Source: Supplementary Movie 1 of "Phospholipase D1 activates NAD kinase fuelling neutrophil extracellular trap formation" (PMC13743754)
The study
The authors use neutrophils isolated from the blood of healthy human donors to ask how lipid-modifying enzymes, including phospholipase D, bear on the cells' metabolism, reactive oxygen production and release of neutrophil extracellular traps (NETs, webs of decondensed chromatin released by the cells).

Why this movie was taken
It belongs to a set of five live-imaging movies comparing unstimulated cells with cells given the activator PMA, alone or after inhibitor pre-treatment. This one is the unstimulated condition: no PMA. Single panel. Blue is Hoechst 33342, a cell-permeable DNA dye; the grey image appears to be transmitted light (not stated in the paper). Confocal time lapse over 4 hours, 100 frames, so about 2.4 min per frame if evenly spaced; no clock is printed. The set was filmed with 2 donors; which donor is shown is not stated. Scale bar 10 µm.

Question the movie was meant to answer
What do the shape of the cells and the distribution of their DNA stain look like over 4 hours without added stimulus?

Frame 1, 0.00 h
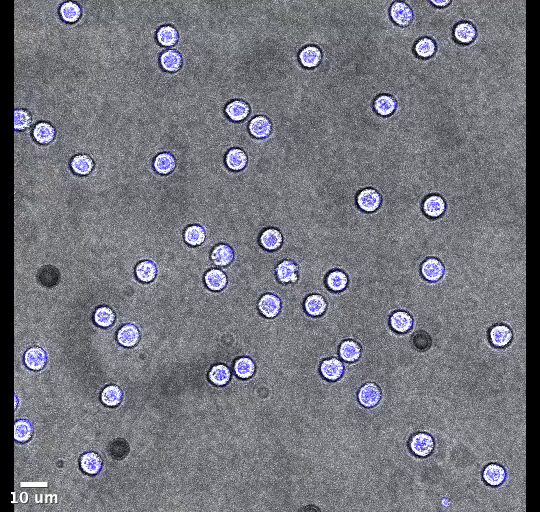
Human neutrophils are short-lived blood cells that carry a lobed nucleus of tightly packed chromatin and a cytoplasm full of granules loaded with proteases and myeloperoxidase. At rest they circulate as spheres. When activated they adhere, polarise actin, assemble NADPH oxidase and make reactive oxygen. With a strong trigger such as PMA, which activates protein kinase C, the chromatin can decondense, the nuclear envelope fails and DNA is expelled as a NET. This unstimulated sample asks how much of that happens from isolation, settling and imaging alone.

At the start the cells look quiescent: nearly all are round, about 8–9 µm across, unspread and scattered singly or in loose pairs, with no clear leading edge or trailing uropod. One cell near the centre has an irregular, bulging margin and another is slightly pointed, perhaps early signs of shape activity. Hoechst stays within the cell outlines, with no DNA clouds or strands outside. Its speckled signal does not resolve lobes against the bright cell bodies, so chromatin compaction cannot be judged well here; and because Hoechst enters live cells, staining does not indicate death. The few dark, Hoechst-negative discs of similar size are probably leftover red cells, and one small Hoechst-positive body may be a cell fragment.

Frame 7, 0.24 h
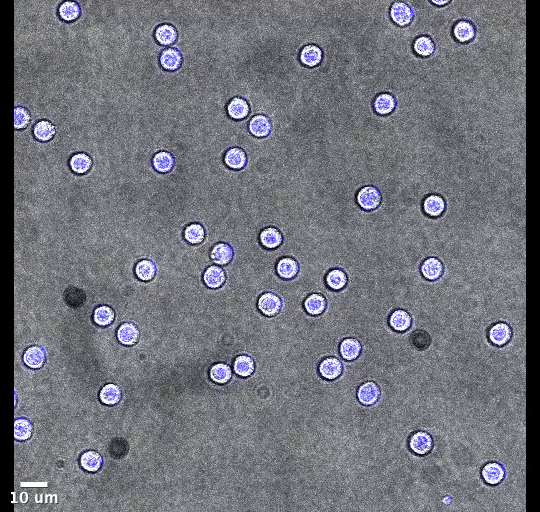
The neutrophils are settling into rest rather than activating. The irregular cell near the centre stretches into an elongated shape within the first few minutes, then draws in and is round by about 0.16 h; the slightly pointed cell also rounds up. The shape activity suggested earlier was therefore transient. Probably the actin cortex briefly pushed out and was then pulled back by myosin tension, perhaps after handling or first contact with the surface, without the sustained front–rear polarity needed to crawl.

The other neutrophils stay round and keep their places relative to one another, with no spreading or migration. Hoechst remains inside every cell, with no sign of DNA release. One presumed red cell slides about 12 µm past nearly stationary neutrophils, which fits passive drift of an unattached cell. The neutrophils' stillness suggests light attachment or simple settling, but cannot distinguish them.

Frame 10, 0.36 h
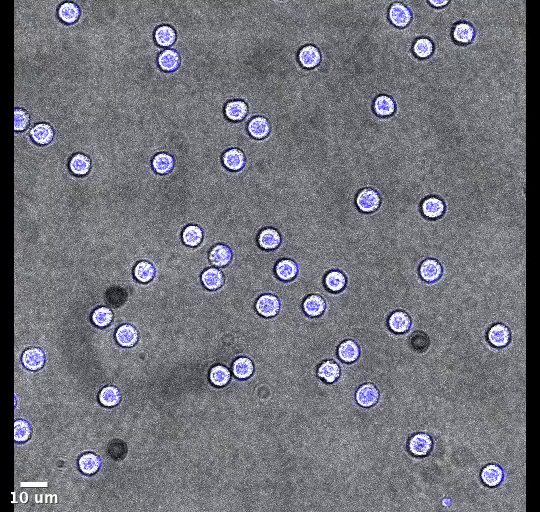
The neutrophils remain largely at rest, but their cortex is not inert: individual cells distort briefly and independently. One of the upper central pair becomes squarish at about 0.28 h, then largely rounds up. A cell farther left has a ragged edge at 0.32 h and is round again by 0.36 h. In the lower pair, one cell now has an uneven, notched margin, and its outcome is still open. This qualifies the earlier picture of simple settling. Local actin protrusion or blebbing, pulled back by myosin tension, is a likely cause. None of these cells spreads, keeps a front or crawls, and the lack of synchrony argues against a shared trigger.

Hoechst stays within every cell, so the shape changes come without visible DNA release. A presumed red cell travels about 16 µm, slowing as it nears a neutrophil that does not respond. That fits passive drift in a fading current, although weak surface contact could also slow it.

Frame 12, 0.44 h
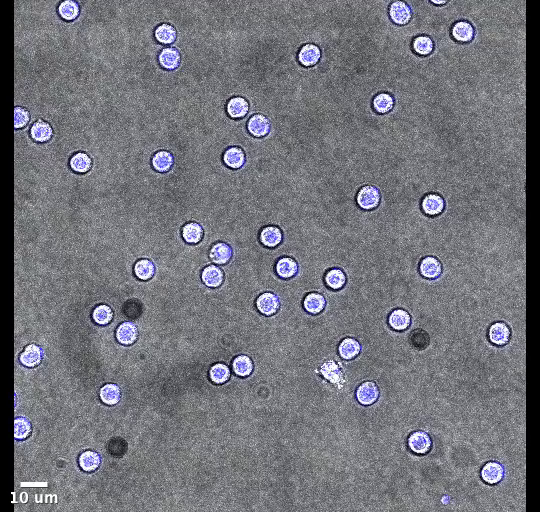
One neutrophil has now left the resting state. The notched cell of the lower pair did not round up: by 0.40 h its smooth outline has broken into a ragged, granular margin, and by 0.44 h it is angular, about 11–12 µm across, with projections at opposite ends. Its round contour and dark rim are gone, which suggests it has flattened. Most likely it has spontaneously adhered and begun spreading with actin-driven protrusions. Extensive blebbing or early membrane failure could look similar, so its fate remains open. Hoechst stays in the cell body with no surrounding cloud, so this is not evidence of a NET.

Its close neighbour stays round, arguing against a shared local signal. One of the upper central pair briefly becomes pointed and rounds again, while a cell at the far left develops an uneven edge. The presumed red cell slips past two unresponsive neutrophils, slowing but not visibly sticking, which favours passive drift.

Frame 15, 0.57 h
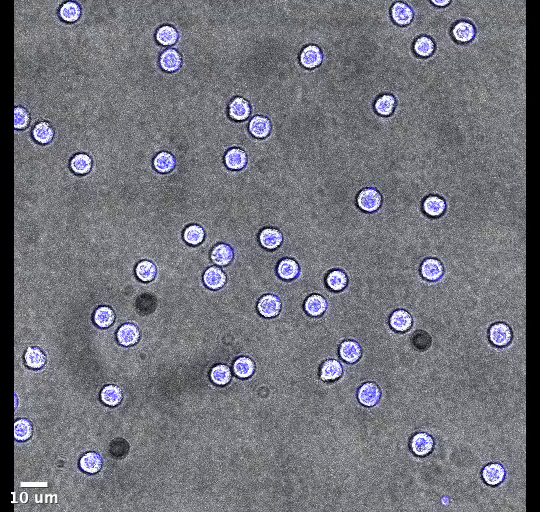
The ragged neutrophil of the lower pair has pulled itself back together, so its shape change was a reversible excursion rather than a lasting exit from rest. By 0.48 h its body is compact, with projections left mainly on one side; by 0.53 h it is a short oval, and by 0.57 h it is nearly round, with its dark rim back and only a small point remaining. This corrects my earlier suggestion that it had left the resting state. Such quick recovery argues against membrane failure or early NET release, and Hoechst stays in the cell body throughout. Most likely actin protrusions or blebs lost support and myosin tension drew the cortex in, perhaps because adhesion was too weak to hold a spread shape.

The neutrophil at the far left follows a similar, milder course: it is angular at 0.48–0.53 h, then almost round. Its timing differs, which again points to cell-by-cell cortical activity. The drifting red cell slows almost to a stop, consistent with a fading current.

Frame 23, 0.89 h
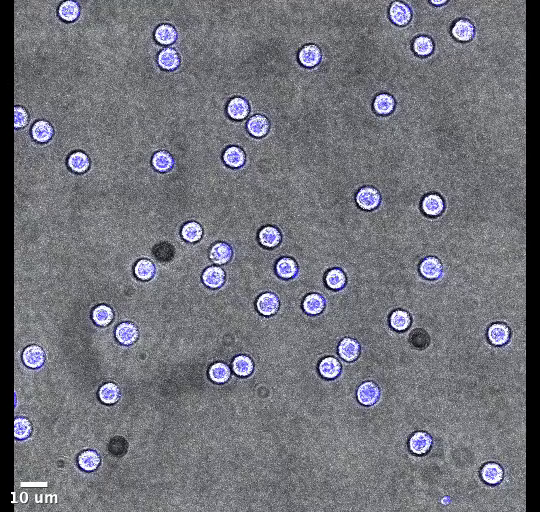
The neutrophils as a population return to the round resting form, and the brief shape excursions keep resolving on their own. The lower-pair cell is smooth by about 0.69 h. The far-left cell loses its last unevenness after 0.61 h. The neutrophil nearest the small Hoechst-positive body turns uneven at 0.65 h, is ragged at 0.69 h and recovers over roughly ten minutes. A different cell takes part each time, which fits local actin protrusion or blebbing retracted by the cortex, without sustained adhesion or polarity.

One central neutrophil, touching the cell below it, stands apart: its rim contrast is weak and its interior uneven, with an off-centre patch. It has looked this way since the first frame, so the state predates the imaging and is not a response to it. Vacuolation or reduced cytoplasmic density from isolation is possible, as is a small focus difference. Hoechst remains inside every outline.

The mobile red cell reverses briefly, then travels about 20 µm between unreactive neutrophils. That corrects the fading-current idea: its passive drift is irregular, while the other two red cells stay put, probably held to the surface.

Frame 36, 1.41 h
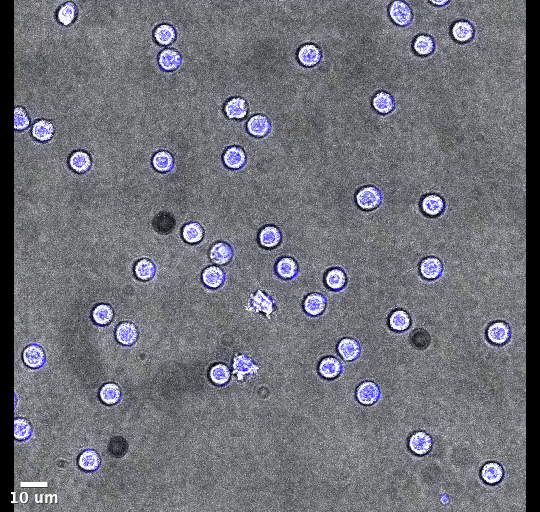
The neutrophils still rest as a population, but single cells keep breaking out into vigorous cortical activity. An upper-left neutrophil is ragged at 0.93 h, throws out a projection at 0.97 h and is round by 1.05 h. A cell just below the lower pair behaves differently: at 1.17 h much of its optically dense content sits in one smooth lobe about 6 µm across, beside a pale, Hoechst-bearing remainder. The lobe is drawn back by 1.25 h and the cell is round at 1.29 h. A single large bleb filled by contraction would look like this. The cell at the upper left edge is ragged at 1.29–1.33 h and compact, though oval, by 1.41 h. At 1.41 h a central neutrophil, only slightly uneven at 1.33 h, and one of the touching pair below it are spiky, about 10–12 µm across. So onset takes five minutes or less, fast enough for actin protrusion or blebbing. Their near-coincidence could be chance, since adjacent cells stay round; their outcome is open.

No Hoechst haze surrounds any of these cells, although the projections are too bright in transmitted light for stain inside them to be read.

The pale central neutrophil stays round and intact, which argues against rapid lysis. The mobile red cell meets one neutrophil twice and leaves both times, without lasting adhesion or a visible response.

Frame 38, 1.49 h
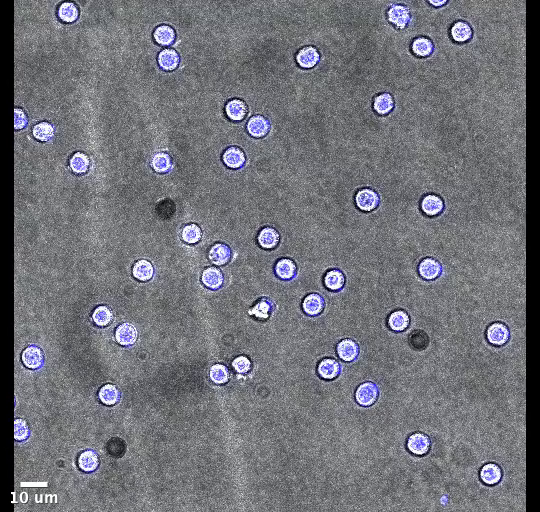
The two spiky neutrophils are pulling back together, but at different speeds. The one in the touching pair narrows by 1.45 h, and by 1.49 h it is round and only about 7 µm across, with a small tuft left on one side. The central cell first stretches, with ragged, bright cytoplasm at one end and visible Hoechst at the other, then contracts into a compact form with a blunt projection. That brief front–back asymmetry resembles polarisation, yet the cell does not crawl; and because the bright cytoplasm would mask Hoechst, the nucleus need not have moved to one end. Myosin-driven contraction against weak adhesion probably explains both retractions. Their recovery without a surrounding Hoechst haze argues against NET release.

Elsewhere, the upper-left edge cell rounds up, while a large upper-right neutrophil develops a rough margin, so the excursions continue cell by cell. By 1.49 h faint wisps border several otherwise round cells, including the pale central one. They could be thin membrane protrusions or shed fragments, though a slight focus change may also have revealed them. The mobile red cell drifts about 5 µm away from its neutrophil neighbour.

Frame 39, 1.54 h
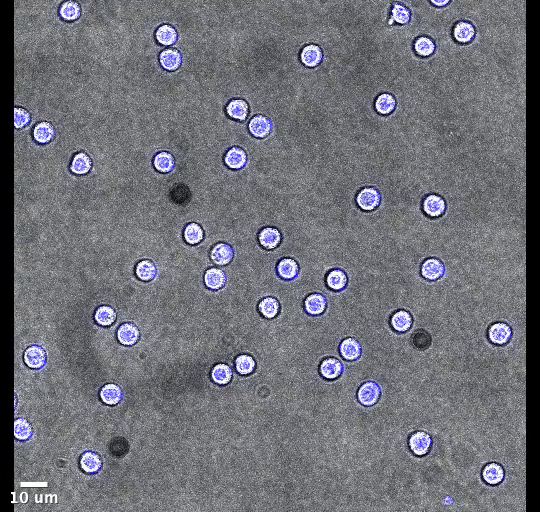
The two neutrophils that were spiky a few minutes ago are back at rest. Within this single interval of about 2.5 min, the central cell draws in its blunt projection and becomes a smooth disc about 8 µm across, while the cell of the touching pair loses its tuft. No fragment remains beside either cell, so they probably reabsorbed the protrusions, although shed pieces could have drifted off. Recovery with Hoechst still inside the outlines argues against lysis or NET release, and again fits cortical contraction unopposed by firm adhesion.

The rough upper-right neutrophil is contracting too: its body is narrower, with one small bright knob left on one side, probably a bleb or the last of a protrusion.

The wisps vanish from several cells at once as rims sharpen, so the earlier wisps were more likely a focus effect than membrane shedding. The pale central cell stays intact with its uneven interior, and the mobile red cell drifts about 7 µm.

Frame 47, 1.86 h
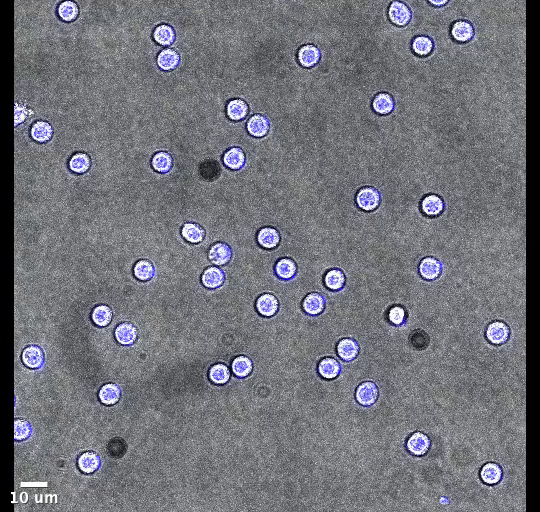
Further neutrophils go through a brief protrusion and contraction, and these cells survive it. The neutrophil beside the pale central cell is slightly uneven at 1.66 h and ragged all round by 1.70 h. By 1.74 h its protrusions lie mainly on one side, with visible Hoechst in the body. It retains one short tail at 1.82 h and is a smooth oval by 1.86 h. Local actin protrusion or blebbing that becomes briefly polarised, then is pulled in by myosin, still fits best.

A right-hand neutrophil next to a stationary red cell goes faster: round at 1.74 h, ragged at 1.82 h, and compact and unusually bright at 1.86 h, bright enough to mask Hoechst except along one edge. This is probably contraction overshoot, since the two cells that had just contracted at 1.54 h have since widened slightly. Early condensation of a dying cell remains possible.

The upper-right neutrophil recovers, and a cell at the left edge turns ragged for the first time; the upper-left edge cell that was ragged at 1.33 h stays round. So the activity passes to new cells rather than returning to earlier ones. No DNA cloud appears, and the pale cell stays intact.

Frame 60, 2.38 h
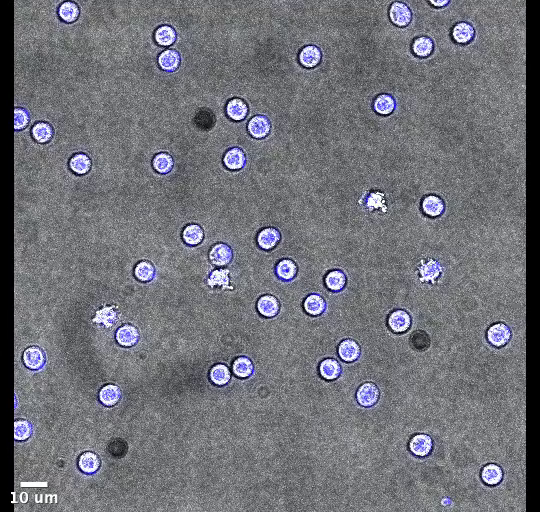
The neutrophils are entering their protrusion–contraction cycles more often, and those with time to finish return to rest. Earlier only one to three cells were ragged at once; four are at 1.94 h, and four different ones at 2.38 h, three of which were round or nearly so five minutes before. About a dozen of the roughly 42 cells take part over this half hour. They are almost all newcomers: more than half the cells have now had an excursion, and none has had two pronounced ones. So the cortex appears to fire once and then stay quiet, for two hours in the earliest cells. Slow priming by surface contact, time outside the body or repeated illumination could be bringing successive cells to threshold, though none of these was tested.

The order is fairly consistent: a neutrophil ruffles or blebs for about 5–10 minutes, contracts into a small, bright body, often with a tuft on one side, then relaxes into a sphere. Two central-right neutrophils, ragged at 2.02 h, are compact at 2.10 h and round by 2.22 h. The compact neutrophil beside the stationary red cell also re-expands, so early death condensation now looks unlikely; myosin contraction overshoot fits.

No DNA cloud appears, and the pale cell stays intact beside its newly ragged neighbour.

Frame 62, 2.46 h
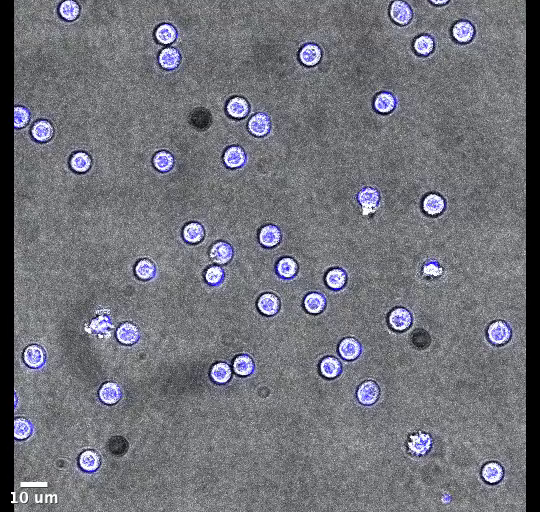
Three of the four neutrophils that were ragged at 2.38 h are now pulling in, each at its own pace. The one touching the pale cell is compact by 2.42 h and a small sphere by 2.46 h. The right-hand cell stays ragged until 2.42 h, then shrinks into a small, bright dome. The upper-right cell first stretches, with dense, bright cytoplasm at its upper end. By 2.46 h its rounded body lies above and the bright tuft below, so the dense part has changed sides in one interval. Such a fast flip suggests a polarity too short-lived for crawling, or a weakly anchored cell that rolled as myosin contracted it. Hoechst is readable only in the less bright part each time, so nuclear movement cannot be inferred.

The left neutrophil remains ragged, and its body shifts about 4 µm relative to its still neighbour. Its path bends, so this looks like unstable traction rather than directed migration. A lower-right cell, barely uneven at 2.42 h, is ragged by 2.46 h, so entry continues without synchrony.

No DNA cloud appears, and the pale cell is still intact.

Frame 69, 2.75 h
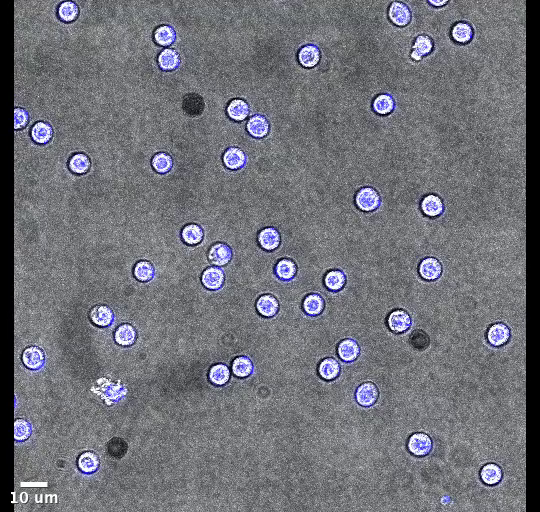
The neutrophils are finishing their burst of cortical activity, and every cell left unresolved at 2.46 h returns to rest. The two right-hand cells round up by about 2.59 h, the left one is nearly round by 2.59 h and the lower-right one is round by 2.67 h. The small sphere beside the pale cell re-expands from about 7 to 8–9 µm, again fitting relaxation after myosin contraction.

The left cell's neighbour goes from round to ragged within one interval, by 2.51 h, contracts into a bright body by 2.59 h and is round by 2.71 h. Contact or a released signal could have set it off, although many earlier neighbours did not respond. Only two further cells start: one at the upper right, now retracting its last bright tuft, and one at the lower left, still about 13 µm across. Fewer starts need not mean a weaker drive. About two-thirds of the cells have now had their excursion and none has repeated a pronounced one, so fewer are left to begin.

No DNA cloud appears, and the pale cell remains intact.

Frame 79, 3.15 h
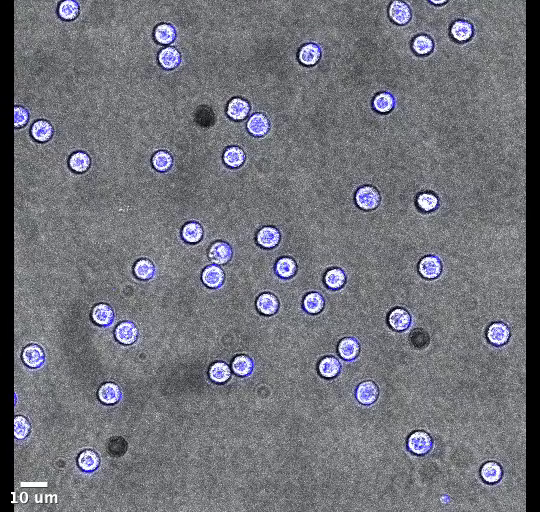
The neutrophils remain in their resting state, broken by single, self-limiting contractile cycles. The large lower-left cell pushes a ragged projection out to one side at 2.83 h, is still ragged but more compact at 2.87 h, and is round by 2.95 h, close to where it began. Its brief elongation therefore did not become crawling, probably because adhesion gave little traction. The upper-right cell has lost its bright tuft by 2.83 h.

The neutrophil below the upper central pair completes a cycle: round at 2.87 h, ragged at 2.95 h, a small bright oval at 3.03 h, slightly notched at 3.07 h and round at 3.15 h. This fits myosin contraction followed by relaxation, and argues again against death condensation. A right-hand cell and one at the left edge also turn ragged around 3.03–3.07 h; the edge cell is nearly round by 3.15 h, while the right-hand one is still a bright, contracted oval.

All three starters are cells that had been quiet until now, while those that fired earlier stay round. With only about a quarter of the cells left to take a turn, three starts in 24 minutes neither support nor exclude progressive priming. No DNA cloud appears, and the pale cell stays intact.

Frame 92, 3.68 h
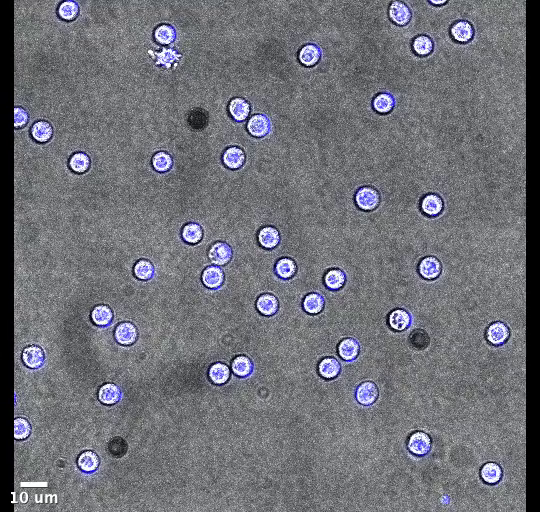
The neutrophils stay in their resting state through most of this half hour, with only two new cortical excursions, both in cells quiet until now. The contracted right-hand oval re-expands to a round cell by about 3.31 h, completing its cycle. In the upper central pair, the lower cell turns slightly angular at 3.39 h and is a small bright oval at 3.43 h. At 3.47 h it drives a smooth, bright lobe about 6 µm across out of a pale, Hoechst-bearing body, nearly splitting into two spheres. The lobe is half withdrawn at 3.52 h and the cell is round by 3.60 h. A single large bleb, filled by contraction and then reabsorbed, fits best; the full recovery rules out loss of that half of the cell.

The lower cell of the upper-left pair goes from round at 3.60 h to radially knobbly by 3.64 h, and is about 12 µm across at 3.68 h. The knobs are discrete and bright in transmitted light, with no Hoechst haze around them, so they are probably membrane and cytoplasm rather than a NET. Its neighbour stays round, and the outcome is open.

The neutrophil beside the stationary red cell keeps its outline, but the dark interior spots that have built up gradually since about 2.5 h are now distinct, possibly vacuoles or condensing nuclear lobes. Early death is therefore possible there, despite its earlier recovery. The pale cell remains intact.

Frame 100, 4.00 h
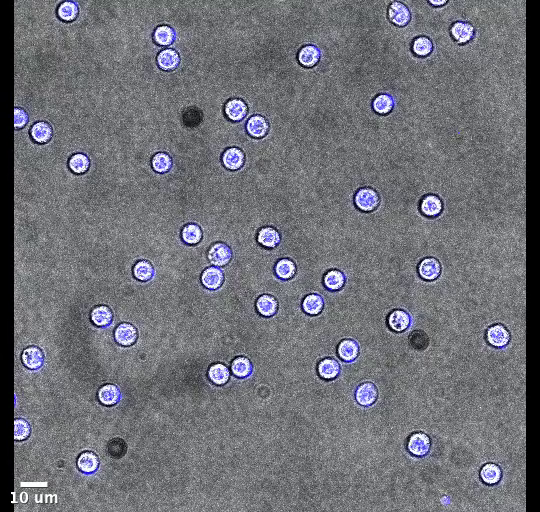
The neutrophils end the four hours much as they began: round, in place, with DNA retained, although their cortex is still active. The knobbly upper-left cell was not releasing a NET. At 3.80 h its protrusions press against its neighbour; by 3.84 h it is stretched into two halves, both carrying Hoechst, perhaps nuclear lobes drawn apart, and at 3.88 h it is round. That fast recovery again fits myosin contraction against weak adhesion; the neighbour, though touched, is scarcely distorted.

Other cells start independently. The partner of the touching-pair cell that was spiky at 1.41 h is uneven at 3.80 h, ragged until 3.96 h and round at 4.00 h, so two cells in contact took their turns more than two hours apart. A central neutrophil frays at 3.88 h and is now almost round, with a small notch. One upper-right cell has just become indented; its outcome is unseen.

The neutrophil beside the stationary red cell keeps its outline and also its dark spots, so early death there stays open. The pale cell is intact. Over four hours nearly every neutrophil in view has had one transient shape change, almost none a second, and none has visibly released a NET.

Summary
Resting neutrophils keep their DNA packed in the nucleus and hold a round shape through cortical tension. NET release would require chromatin decondensation and rupture of the nuclear and plasma membranes. Here about 42 unstimulated neutrophils stayed mostly round, 8–9 µm across and in place for 4 hours, while single cells broke out in brief shape changes. In a typical excursion a round cell turned ragged within 2–5 minutes, contracted into a small bright body, often with a tuft or lobe on one side, then relaxed, all in roughly 10–25 minutes. Examples include the lower-pair cell (0.36–0.69 h), two near-coincident cells (1.41–1.54 h) and the upper-left cell (3.64–3.88 h). About 36 of the 42 had one pronounced excursion and none clearly generated a second. Starts peaked around 1.5–2.5 h, with four or five cells active at once, then declined as fewer unfired cells remained, so the decline says little about priming. Actin protrusion or blebbing, retracted by myosin against weak adhesion, is my best explanation, but neither protein was imaged. No cell crawled persistently, visibly lysed or released a DNA cloud.

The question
Without added stimulus, the neutrophils stay predominantly round and Hoechst stays within their outlines; the frames at 0.00, 0.57 and 4.00 h are nearly interchangeable. In the companion PMA movie the same stain spreads into pale discs of about 150–180 µm² from roughly 2 h, whereas Hoechst patches here stay near 45–65 µm², so decondensation on that scale would have shown. Shape is not static, however: 1.41, 2.38 and 2.46 h show ragged or contracted cells, and by 2.75 h nearly all have recovered. A few slightly notched cells at 4.00 h have no seen outcome. The movie answers clearly for cell shape and gross DNA retention, but only partly for DNA distribution within cells, because bright transmitted light masks Hoechst wherever the cell is dense, hiding nuclear lobes and subtle decondensation. It is one field from one donor.

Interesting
First, each neutrophil fires once. If about 36 excursions struck cells at random, only about 25 of 42 would be hit and many would repeat; here repeats are almost absent, and neighbours fire no closer in time than chance. That points to a cell-intrinsic, one-off event or a rest period of hours, rather than a repeatedly firing cortex or a spreading signal. One guess is loss of a primed state left by isolation: other work found that primed neutrophils return to quiescence over 40–120 min (PMC5470826). Another is accumulated light: strong near-UV light decondenses neutrophil chromatin within 1–2 h (PMC6823194), which is not seen here, but smaller doses might still disturb the cortex. I am confident of the pattern, less so of the cause. Longer filming, varied light dose and delay after isolation, and live actin, calcium and membrane labels would test this.

Second, two cells drove one smooth lobe about 6 µm across out of a pale Hoechst-bearing body and took it back within minutes (1.17–1.29 h and 3.43–3.60 h). This looks like a large bleb, whereas most cells ruffle all round. Confidence is moderate for the shape and low for its cause. Whether the nucleus moves to one side during contraction cannot be judged, because the dense side masks Hoechst. Three-dimensional imaging with nuclear and cortical markers would decide.

Third, the pale central neutrophil had weak rim contrast and an uneven interior from the first frame and stayed intact, and the cell beside a stationary red cell gained dark spots gradually from about 2.5 h and kept them. Vacuolation, early apoptosis or focus could explain either; confidence is low. Annexin V, an impermeant DNA dye and focal stacks would test this.

